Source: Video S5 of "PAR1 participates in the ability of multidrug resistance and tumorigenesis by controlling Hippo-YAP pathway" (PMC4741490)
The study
The authors use human gastric cancer cell lines to ask how the receptor PAR1, switched on by the agonist peptide TFLLR-NH2, relates to Rho, the Hippo-YAP pathway and cell behaviour, including migration.

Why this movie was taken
It belongs to a set of scratch assays comparing agonist alone, agonist after C3 (a Rho GTPase inhibitor) and agonist after YAP1 knockdown. Here, if S5, MKN74 cells, which express PAR1 naturally, were pretreated with C3 for 5 h and then incubated with TFLLR-NH2. A near-confluent layer was scratched with a 200 µl pipette tip. Single greyscale transmitted-light view (phase-contrast in appearance), no fluorescent marker, black bars at the sides. Frame interval, duration and scale are not given; the paper's still images were taken at 0 and 24 h.

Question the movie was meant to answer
How do the cells at the scratch edges move, and does the gap change, under this treatment?

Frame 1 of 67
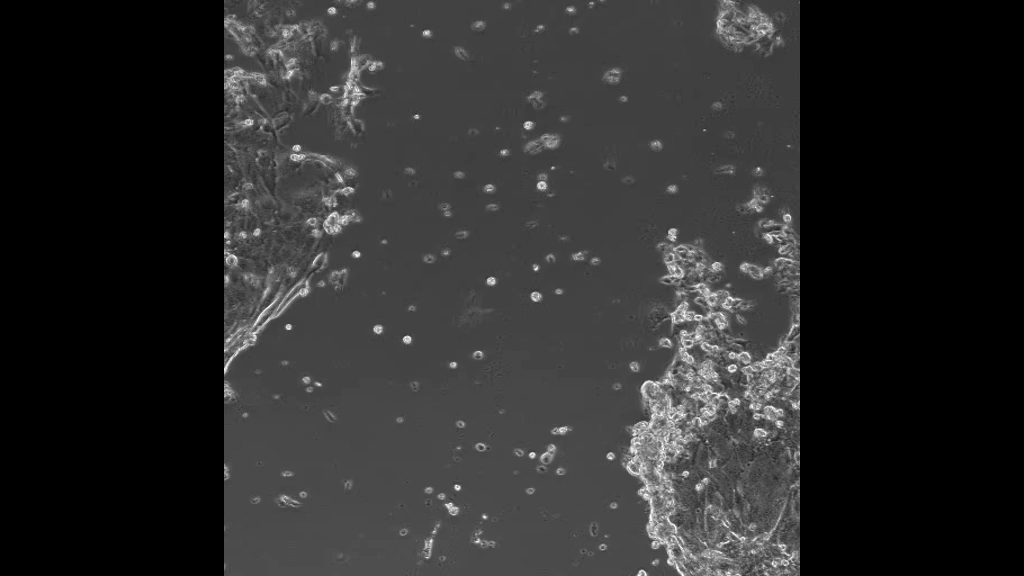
These are probably MKN74 gastric cancer cells, an epithelial line that grows as cohesive sheets, and the scratch has just given two sheets a free edge. In epithelia generally, edge cells respond by extending actin-driven lamellipodia, gripping the substrate and pulling their neighbours along, while Rho-driven actomyosin contraction retracts the rear and tensions the margin. PAR1, activated by TFLLR-NH2, typically signals through G12/13 to RhoA, which can also restrain LATS and let YAP enter the nucleus. The paper's order of movies makes this most likely the C3 experiment, in which the toxin should have ADP-ribosylated and disabled RhoA, B and C, so the test is whether PAR1-driven migration survives without them.

For now the sheets are separated and look freshly injured. The right-hand margin is heaped with rounded, refractile cells, probably peeled back by the tip, while flatter, darker cells behind it remain spread. The left-hand sheet is ragged, with long, straight strands along its lower border that suggest cells stretched under tension or a folded edge. Single rounded cells and small clumps lie scattered in the gap, dislodged and either loose or barely attached. One flat, fan-shaped cell is faintly spread beside the right margin, but I see no broad lamella along either sheet; one frame cannot show whether the edges are moving, nor can phase contrast report Rho or YAP activity.

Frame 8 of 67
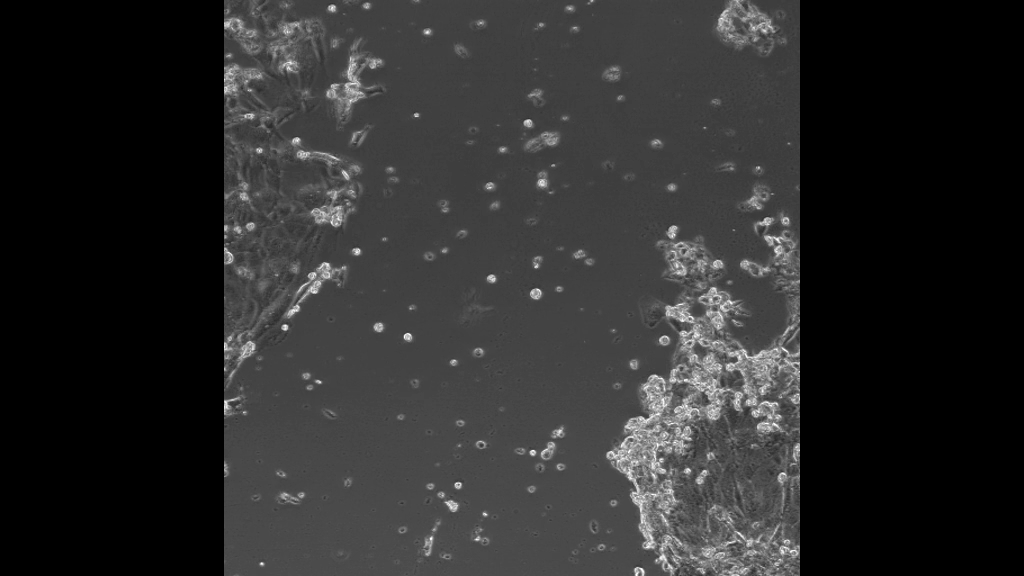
The injured margins are unfolding and re-settling, with only modest net advance into the gap. On the right, the heaped cells slump outward until they touch a rounded cell that had lain just ahead and barely moved, while the smooth folded lobe above them breaks into separate rounded cells. Most of this shift comes early, so it probably combines relaxation of peeled tissue with renewed adhesion, rather than sustained migration.

On the left, the long border strands lose their taut, continuous outline and become beaded with rounded cells, as expected if stretched cells release tension or attachments. A flat cell at the foot of the small island beside this sheet draws out into three processes and then frees itself as a spindle, showing that some cells can elongate and leave their neighbours.

The flat, fan-shaped cell beside the right margin becomes distinct and keeps its broad, spread front. Spreading of this kind is mainly Rac-driven elsewhere, so it would not by itself show whether Rho was blocked. Most isolated cells stay rounded and in place.

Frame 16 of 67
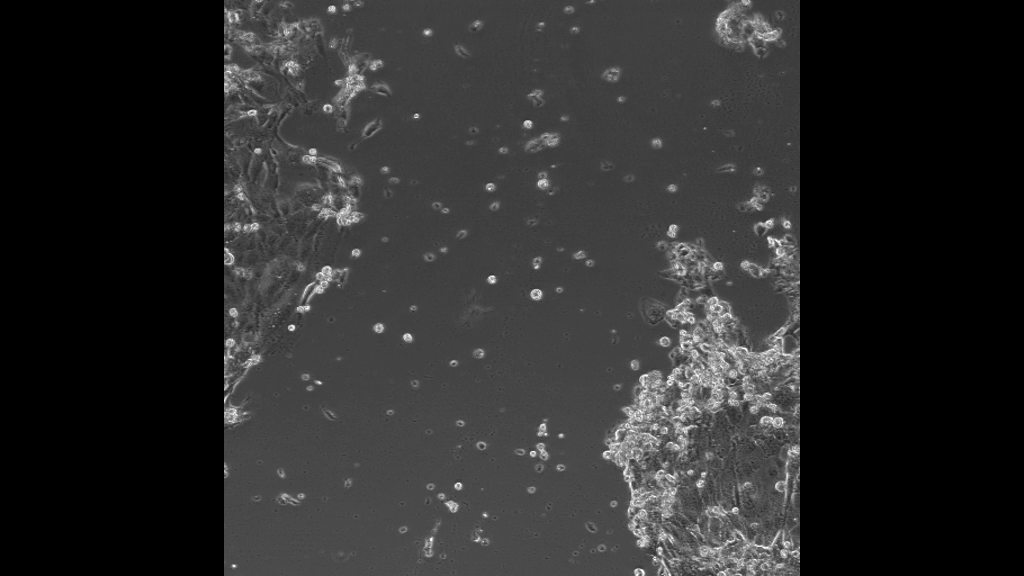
The sheets are still reorganising their edges more than closing the gap, although a few cells beside the left sheet are now moving on their own. The spindle cell does not simply leave the island: it reaches back with a third process and touches the island's foot again midway through the interval, then lets go and draws away. It ends with its fuller body farther out and a thin process behind. This could be front protrusion with slow rear release, and impaired tail retraction is known when Rho is inhibited, but the thin end may equally be a new protrusion. A neighbour on the island's gap-facing side also flattens and separates.

The left sheet acquires a smooth, concave border between two attached points, suggesting tension from actomyosin or passive stretch. Lower down, the strands shorten, and flat cells spread beyond them along the border.

On the right, heaped cells pack together and a side projection draws into the mass, while the foremost tip gains little ground. The fan-shaped cell stays spread in place. Most gap cells remain rounded and stationary; one small cluster shifts abruptly, probably from loose attachment rather than crawling.

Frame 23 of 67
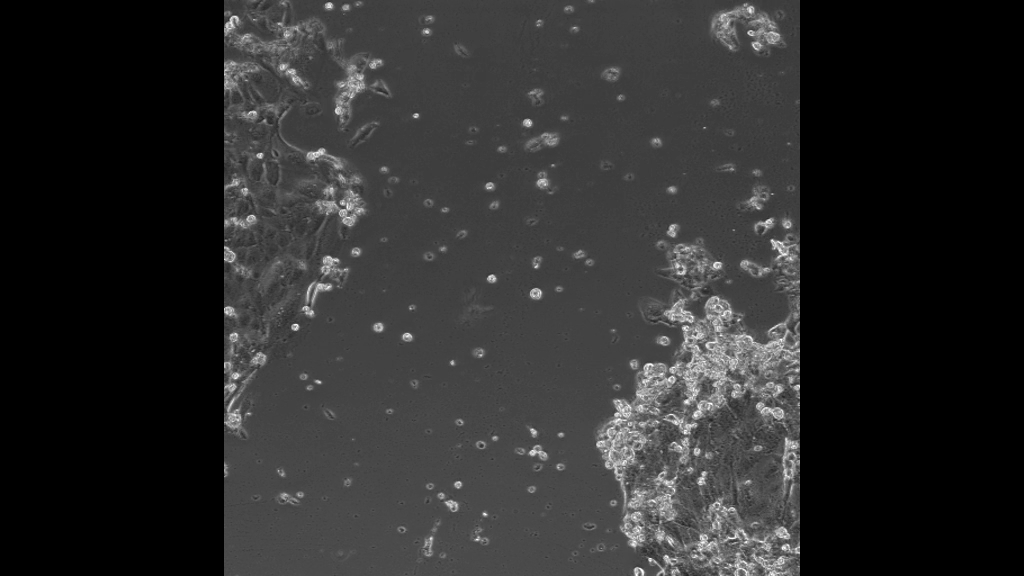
The heaped right margin is sorting into compact clumps while pushing only slightly into the gap. Its foremost rounded cells bulge outward gradually, and a taut border spans the stretch from this bulge to the clump below. Behind them the pile thins, leaving flatter cells more exposed, and the upper lobe rounds into a tight ball. Strong cell-cell adhesion relative to substrate grip, plus cortical tension, could produce this; passive settling of peeled tissue remains possible. The detached ring-like aggregate also opens into an arc.

Beside the left sheet, the spindle cell's body shifts back toward its thin end, lengthening without net advance. The thin end therefore behaves more like a protrusion into which the body flows than a tail waiting to be released, or the cell has reversed. Its neighbour spreads into a triangular shape, showing that protrusion continues locally. The left sheet's concave border persists, so its tension is being held rather than converted into closure, and most gap cells remain rounded and stationary.

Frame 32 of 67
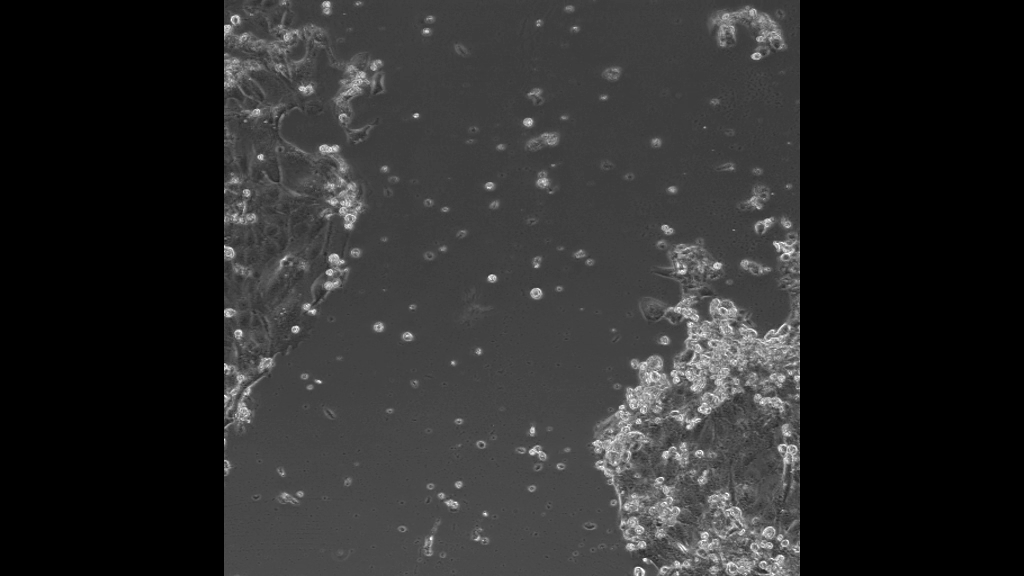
The sheets are still reorganising more than closing the gap, and the small island beside the left sheet is exchanging contacts on several sides. A thin strand of cells now links its top to the sheet. Below, the spindle cell widens and puts out a short process that meets the island's lower end, the same contact it had made and lost before; the triangular neighbour narrows and draws up against the island's side. Their separation looks like reversible exploration rather than lasting escape. Cadherin could mediate such touches, but phase contrast cannot show whether a junction forms.

Lower on the left, the remaining bright strand flattens into the sheet, and a thin border with small protrusions becomes visible, suggesting spreading and slight local advance. Within both flat layers a cell rounds up for about two frames and flattens again, as a dividing cell would, although I see no clear furrow.

On the right, the heaped cells gather into tighter clumps and a bridge of piled cells breaks up, exposing more of the flat layer, which probably lies beneath the heap. A thin, smooth margin now joins the forward clumps, but their tip gains very little. Most gap cells stay rounded and in place. Edge remodelling thus persists without much directed migration, though this cannot be assigned to Rho or YAP loss without the control.

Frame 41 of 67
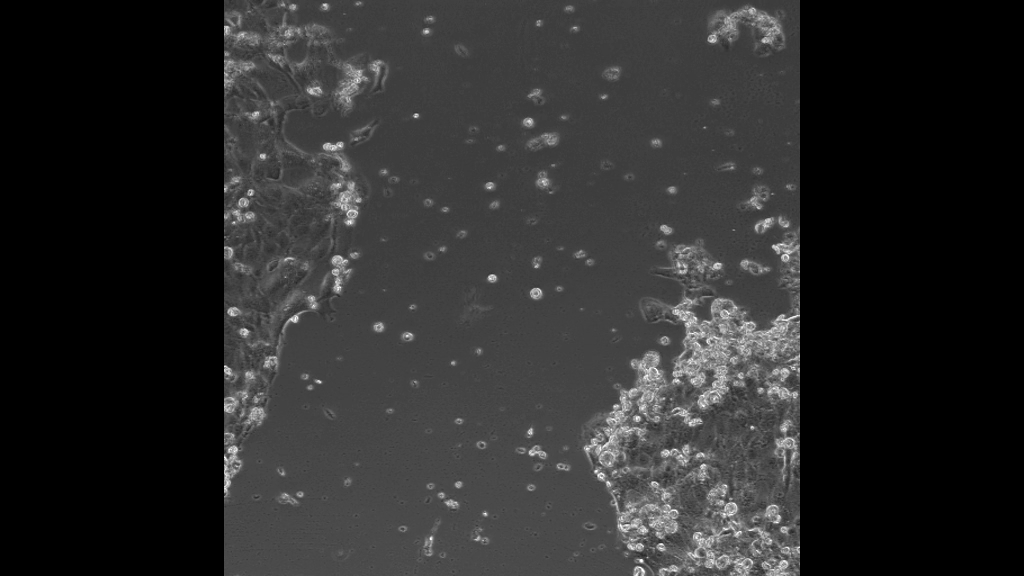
The two margins now behave differently: the right one spreads a thin, flat lamella, while part of the left one loses its lamella and recoils. On the right, a pale skirt of cytoplasm widens gradually beyond the forward clumps, and their tip advances slightly with it. This fits actin-driven spreading by cells beneath or at the foot of the heap, and is the clearest protrusion of that margin so far. A taut border trails from that tip to the clump below.

On the left, the thin border breaks within two or three frames into scallops between pointed fibres, then pulls back to a smooth arc that deepens and leaves a stretched projection at its upper end. Attachments there probably failed one by one, letting contractile or elastic tension pull the edge inward. Farther down, the sheet gains ground, so loss and advance coexist.

Inside the left sheet a flat cell rounds up, splits into two bodies across a bright cleft and flattens again within about four frames, a division. Cleavage elsewhere normally needs active RhoA at the equator, and C3 blocks its accumulation there (PMC3737224), so if C3 is present this cell may have kept some Rho activity or cleaved by another route.

The spindle cell parts from the island almost at once, while a flat cell from the concave border reaches the island's lower end. Most gap cells remain rounded and stationary.

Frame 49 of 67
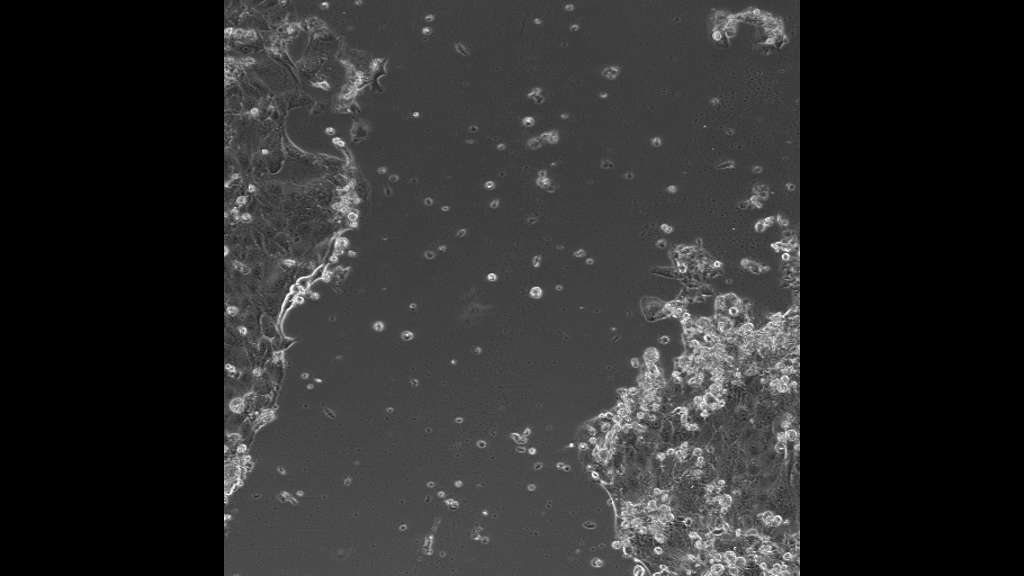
The left sheet's recoil has become a partial peeling: its tensed arc comes loose early in the interval and probably folds back on itself. Within a couple of frames the smooth edge and its stretched projection give way to two bright, roughly parallel ridges, thick enough to refract strongly. The ridges then buckle slowly and become wavy, as expected when a taut margin loses its anchors. Just below, the edge hollows into a new, smaller arc ending in a sharp point, so load has probably passed to the next adhesion. Farther down, the sheet still creeps forward slightly.

The spindle cell abruptly withdraws both ends and becomes a flat disc with a thin rim all round. It covers about the same area as before and does not turn refractile, so it has lost its polarity rather than its grip. The island's gap-facing cell becomes angular, with several pointed processes. Loose gap cells barely move, which argues against a general disturbance.

On the right, the lamella edges forward only a little. The peeling could reflect residual or Rho-independent contractility, or stored elastic tension; phase contrast cannot separate these.

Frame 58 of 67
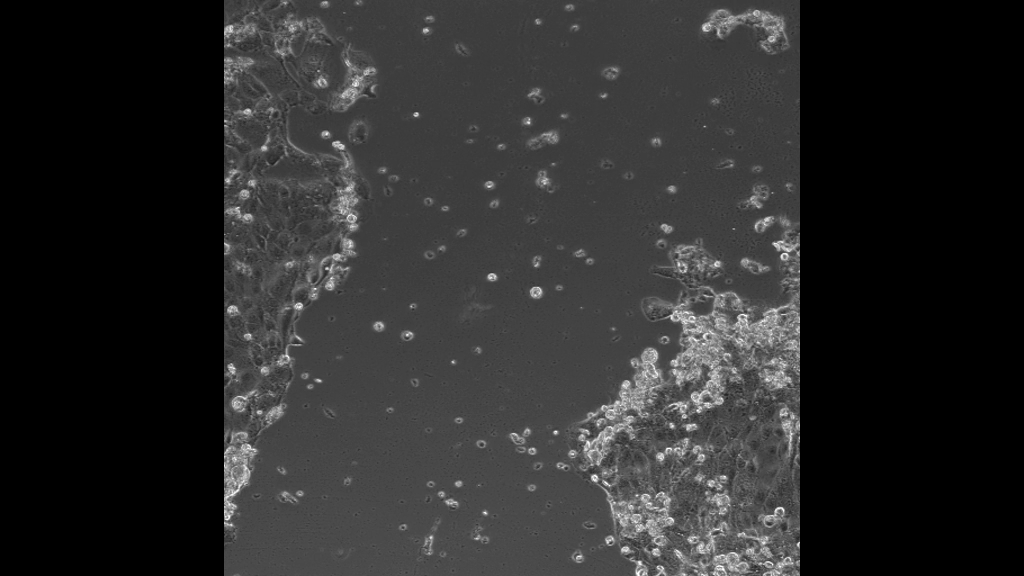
The left sheet is repairing its peeled margin: the folded edge spreads flat again instead of detaching. Its bright, buckled ridges persist at first, then lose height and fade around the middle of the interval, leaving flat cells with scattered rounded ones along the border. The small arc below fills in as the sheet moves slightly past its former edge, while the sharp point persists, probably as a retained adhesion. The peeling was thus largely reversible; renewed substrate adhesion and actin-driven spreading, probably after tension fell, would explain this.

Behind this margin the sheet is also multiplying. A flat cell rounds, is cut by a bright cleft and leaves two neighbours side by side within about three frames; a second cell nearer the concave border does the same at almost the same time, and the right sheet's flat layer probably holds another late in the interval. New cells may add to the advance, alongside crawling and spreading.

On the right, the lamella narrows into a pointed front and gains a little ground. Its upper border straightens, consistent with tension between the tip and the clumps behind, where more flat layer is exposed.

The former spindle cell stays a flat, unpolarised disc, while the island's angular cell loses most of its processes. Spreading thus remains possible under this treatment, but neither advance has closed much of the gap.

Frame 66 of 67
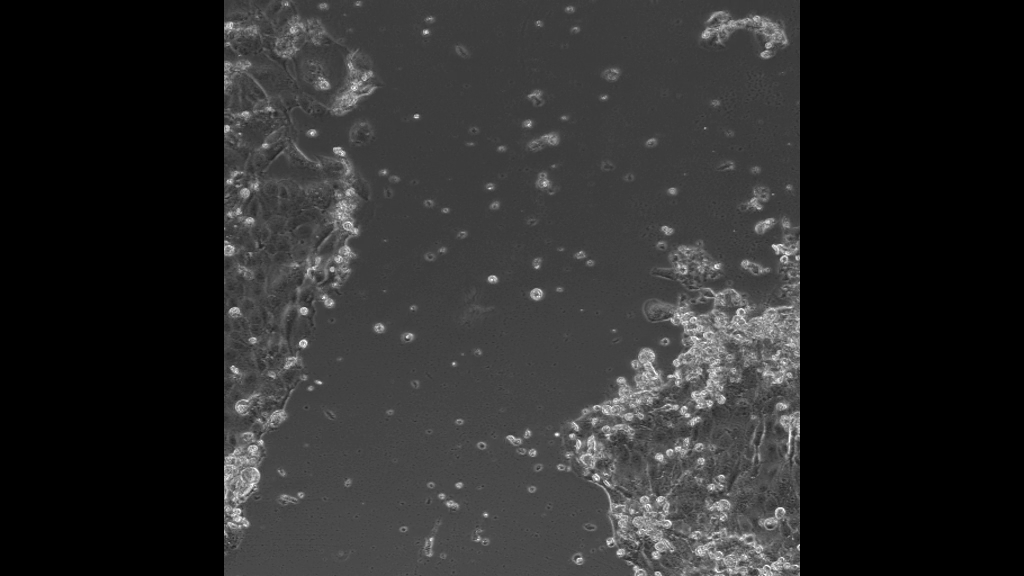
The left sheet has resumed its slow advance now that its last strained anchor has given way. The sharp point below the repaired edge turns within one frame into a bright, rounded cell that stays at the margin, so a cell or cell end stretched there has let go and rounded up. Flat cells then move past it as a smooth front until they reach small rounded cells that have not moved, which makes this real sheet progress. Higher up, the long-held concave border straightens into an oblique line, so its tension is being redistributed.

On the right, the pointed lamella gains only a little. In the flat layer behind it a cell rounds slightly and is pinched in two in a single frame, and the daughters flatten in place over the next two, so division continues there too. Close by, another rounded cell becomes bright and two-lobed, then gives way late to long, bright, paired ridges. These could be folds or a slit opening as the layer stretches; their abruptness suggests strain more than crawling.

The former spindle cell stays a flat disc. Near the movie's end, the gap is still wide open: cells spread, pull and divide, but collective closure is weak.

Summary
The gap separates two cohesive sheets, probably MKN74 under C3. Their movement reflects a balance between spreading, substrate grip, cell-cell cohesion and tension. In epithelia generally, Rac drives lamellipodia while Rho-actomyosin tensions and retracts; this movie reports neither directly. No clock is given, so times are frames; if the movie spans the paper's 24 h, one frame is roughly 22 minutes.

In frames 1-16, the injured margins settled: the right heap slumped outward and the left strands beaded and shortened. In frames 16-32, the heap sorted into clumps, exposing flatter cells, while a spindle cell beside the left sheet repeatedly touched and left a small island. By frame 41 a lamella led the right margin and the left edge had lost its lamella and recoiled; by frame 49 that edge had folded into ridges. It respread by frame 58 and advanced smoothly by frame 66.

The advance was slow but cumulative on both sides. The right tip and the lower left margin each gained about five rounded-cell diameters, and cells divided inside both sheets. Loose gap cells mostly stayed rounded and in place.

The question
Partly answered. The edges move slowly and unevenly, and the gap narrows without closing. Frames 1 and 66 show it best: across the right sheet's leading tip, the gap loses at least a quarter of its width, while farther up it loses under a tenth. Frames 16, 32, 49 and 66 show the tip advancing in small steps, so this is not only early settling. Frames 34-58 show recoil and recovery interrupting the left margin's progress.

The paper's companion movies of the same line, with about the same number of time steps, suggest slower closure here. The sheets' share of the field rises from about 30 to 38% in this movie, from 36 to 56% with agonist alone, and from 35 to 46% after YAP1 knockdown. That fits a Rho contribution, but it is one field each, the starting edges differ (heaped here, clean with agonist alone), and no untreated movie is available. Replicates with matched edges and a division blocker would separate migration from growth.

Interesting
1. The left edge recoiled, folded and respread (frames 34-58). If C3 is present, this could mean residual or Rho-independent contractility, or passive elasticity. I am confident of the event, not the cause. Laser-cutting the edge with and without blebbistatin, plus a Rho activity assay, would separate these.

2. Flat cells rounded, cleaved and respread in both sheets (clearest at frames 34-38, 52-55 and 59-62). Cleavage elsewhere relies on RhoA at the equator, and C3 prevents its accumulation there (PMC3737224), so Rho may be only partly blocked, or these adherent cells may cleave without it. I am confident of the cleavage, unsure whether daughters fully separate. A RhoA ribosylation blot and counts of binucleate cells over time would test this.

3. The island beside the left sheet became linked to it, first by a strand at its top (by about frame 28) and then by flat cells lower down, while the wide gap stayed open. Short gaps may close because protrusions can reach neighbours and form junctions. I am moderately sure of the joining. Patterned gaps of graded width, with labelled E-cadherin, would test this.

4. Most isolated gap cells remain rounded while sheet cells spread. They may be dying, poorly attached or dependent on neighbours for spreading; debris is possible for the smallest. I am sure they barely move, unsure why. Viability and caspase dyes, then replating single cells with and without treatment, would distinguish these.

